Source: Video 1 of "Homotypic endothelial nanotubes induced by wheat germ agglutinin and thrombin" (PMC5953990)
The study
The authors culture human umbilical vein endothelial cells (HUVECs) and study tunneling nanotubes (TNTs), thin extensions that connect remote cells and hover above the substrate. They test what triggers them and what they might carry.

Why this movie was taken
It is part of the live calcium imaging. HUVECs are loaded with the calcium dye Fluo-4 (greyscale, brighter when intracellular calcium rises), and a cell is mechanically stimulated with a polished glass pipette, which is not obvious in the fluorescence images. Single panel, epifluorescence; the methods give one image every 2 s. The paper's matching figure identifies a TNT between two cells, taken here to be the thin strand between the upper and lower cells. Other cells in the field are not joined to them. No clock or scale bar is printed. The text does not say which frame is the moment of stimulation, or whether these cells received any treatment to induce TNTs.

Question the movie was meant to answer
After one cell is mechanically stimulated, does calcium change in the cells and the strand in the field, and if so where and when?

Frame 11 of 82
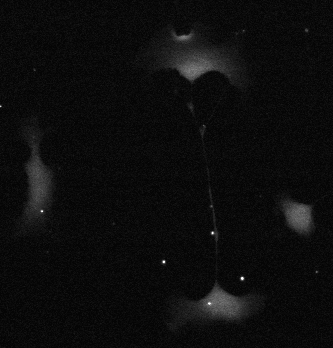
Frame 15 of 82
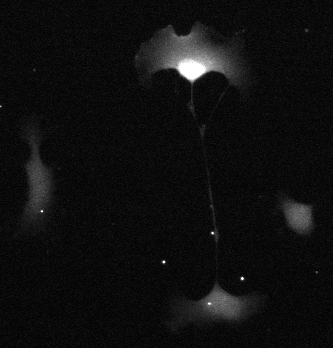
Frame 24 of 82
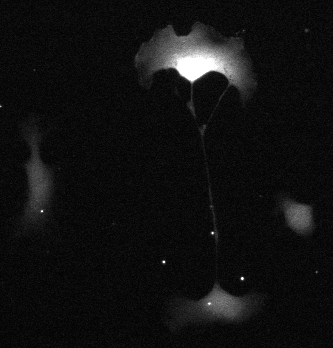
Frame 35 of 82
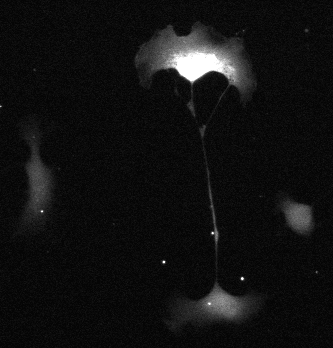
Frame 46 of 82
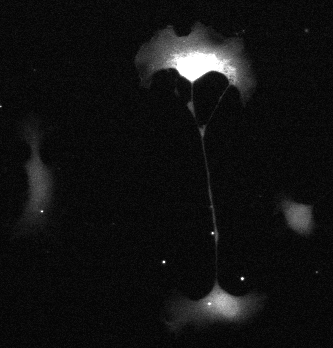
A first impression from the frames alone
The fork may be a signalling boundary, so the strand may be two cells' processes joined there. Seen: both branches brighten at their upper-cell ends by frames 15 to 17 and stay bright. The fork swelling gains only modestly, its main rise waits until the front arrives from below (about frames 40 to 46), and both branches look faint or broken just above the fork. The lower half of the strand and the lower cell start almost together. Inference: the part below the fork may belong to the lower cell and meet the upper cell's branches at a narrow or closed-ended contact, perhaps with gap junctions, instead of forming one continuous lumen. Gap-junction-containing nanotubes have been described in other cells. Very thin branches slowing buffered calcium could give the same pattern.

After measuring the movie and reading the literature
Calcium signal stalls near the strand's fork
In the one forked strand filmed, calcium filled the poked cell's branches within seconds but only leaked past the fork, and about half a minute later a separate wave started low on the strand and ran back up to it; whether two cells' processes meet there was not tested.

A poked endothelial cell signals to a distant partner through a thin strand, and the source paper describes calcium passing along it. In the one forked strand filmed, the signal does not simply travel down. What the fork is made of cannot be told: no tracer, membrane label, connexin block or electron microscopy was done.

What is seen: the upper cell's branches light at their roots by frames 15-17 and stay bright. In the left branch the step is large to y118 and undetectable a few pixels on, about 5 um above the fork. The right branch fades gradually, so a clean stop holds in one of two branches. The fork is not sealed. It brightens by about a third before anything arrives from below, and that rise fades within 10-15 um. Near frame 30 a strong signal starts about 50 um lower, where no earlier calcium rise was detected, and runs up at about 5 um/s, reaching the fork near frames 43-45. The lower cell's main rise follows at frames 44-57. Beads, drift and background do not explain this.

Two processes joined by a leaky contact would account for it, at about 45%; gap junctions specifically, about 30%. Two tests run on this second pass went against that reading. The lower cell's second pulse fades out well below the fork. And the persistence of the signal changes smoothly from strand to branch, with no sharp divide. The dim link above the fork and the graded right branch also fit one continuous tube with a narrow or release-poor stretch, which I put at about 40%. A wave can also stall at a branch for geometric reasons, as reported for T-shaped chains of these same cells. In favour of a real restriction, Movie 2's unforked strand fills in one or two frames.

Across movies, the fork stall with a backward front is seen in 1 of 3. Movies 2 and 3 show only that a process lights to its end before the next cell responds, which any cell contact would give.

Figure 7 contains the pattern but the paper does not comment on it, and it leaves gap junctions and IP3 for further analysis. Figure 8 adds nothing on this, and the supplement's figures could not be displayed. The nearest paper opened shows connexin spots where nanotubes meet astrocytes, with calcium passing. The two closest calcium studies were not available. What remains new is narrow: one strand in which the signal stalls near a fork and a delayed wave runs back to it.

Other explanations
1. One continuous tube with a thin, release-poor or geometrically loading fork (about 40%). For: graded right branch, leak, smooth persistence gradient, dim link. HUVEC cell chains are reported to stop calcium waves at a T junction through source-sink loading (PMC3531288), so a fork can stall a wave without a membrane across it. Against: the left step stops above the fork, before the widening; in Movie 2 thinness does not slow the signal.
2. Released ATP or another diffusible signal triggering the lower process (about 10%). For: onset far down the strand with no measured calcium before it. Against: two of two unconnected cells measured rise only 3-8% up to frame 46, though they may be less sensitive; the strand nearest the source is not first.
3. Optical artefact, glare, focus or motion (under 5%). Against: stable beads, drift below 0.5 px, local background removed, opposite time courses in neighbouring segments. A 10-20% offset along the lower strand at the touch remains unexplained.
4. Dye flow (under 5%). Against: the lower-strand rise is reversible and starts far from the source.

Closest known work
Nearest opened: PMC3469499, neuron-astrocyte TNTs with mechanical stimulation, Cx43 spots at the TNT-astrocyte contact in 7 of 20 tubes, calcium passing. Same: a junction on a nanotube carrying a signal. Differs: cell types; junction at the cell end; no front mapped within the tube in passages read.
PMC3531288 (opened): mechanically stimulated HUVEC chains and T structures; waves about 17 um/s; can stop at a junction cluster. Same: endothelial wave stalling at a branch. Differs: whole cells, not one strand; no backward wave in passages read.
PMC4710989 (opened): HeLa tubes, close-ended : open : gap-junction about 1:2:4; conductance.
PMC8851476 (opened): interpericyte TNTs join distal processes by gap junctions (their earlier work).
PMC6341166 (opened): EM of neuronal TNTs, open-ended, one closed tip.
Not available: PMC5035603 (Lock 2016, TNT calcium by IP3 through gap junctions) and PMC3077701 (Smith 2011, active calcium signals within TNTs); either may already show this.
Left as new: a stall at a fork and a delayed wave running back to it in one HUVEC strand.

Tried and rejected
First automatic right-branch trace ran through the cell body; redrawn in a check. A fully sealed fork: rejected by the early leak. "Lower strand and lower cell start together": rejected, the strand leads. Second pulse as an independent marker of the boundary: tested and failed, it fades out at y158-180, below the fork. Persistence as a sharp divider: tested and failed, it is graded. Left-swelling inflection: real (hinge SSE 59-60 against linear 130, quadratic 77) but not tightly timed. Sigmoid onsets at y132 and y148 had errors of 3-7 frames and were not used for speed.

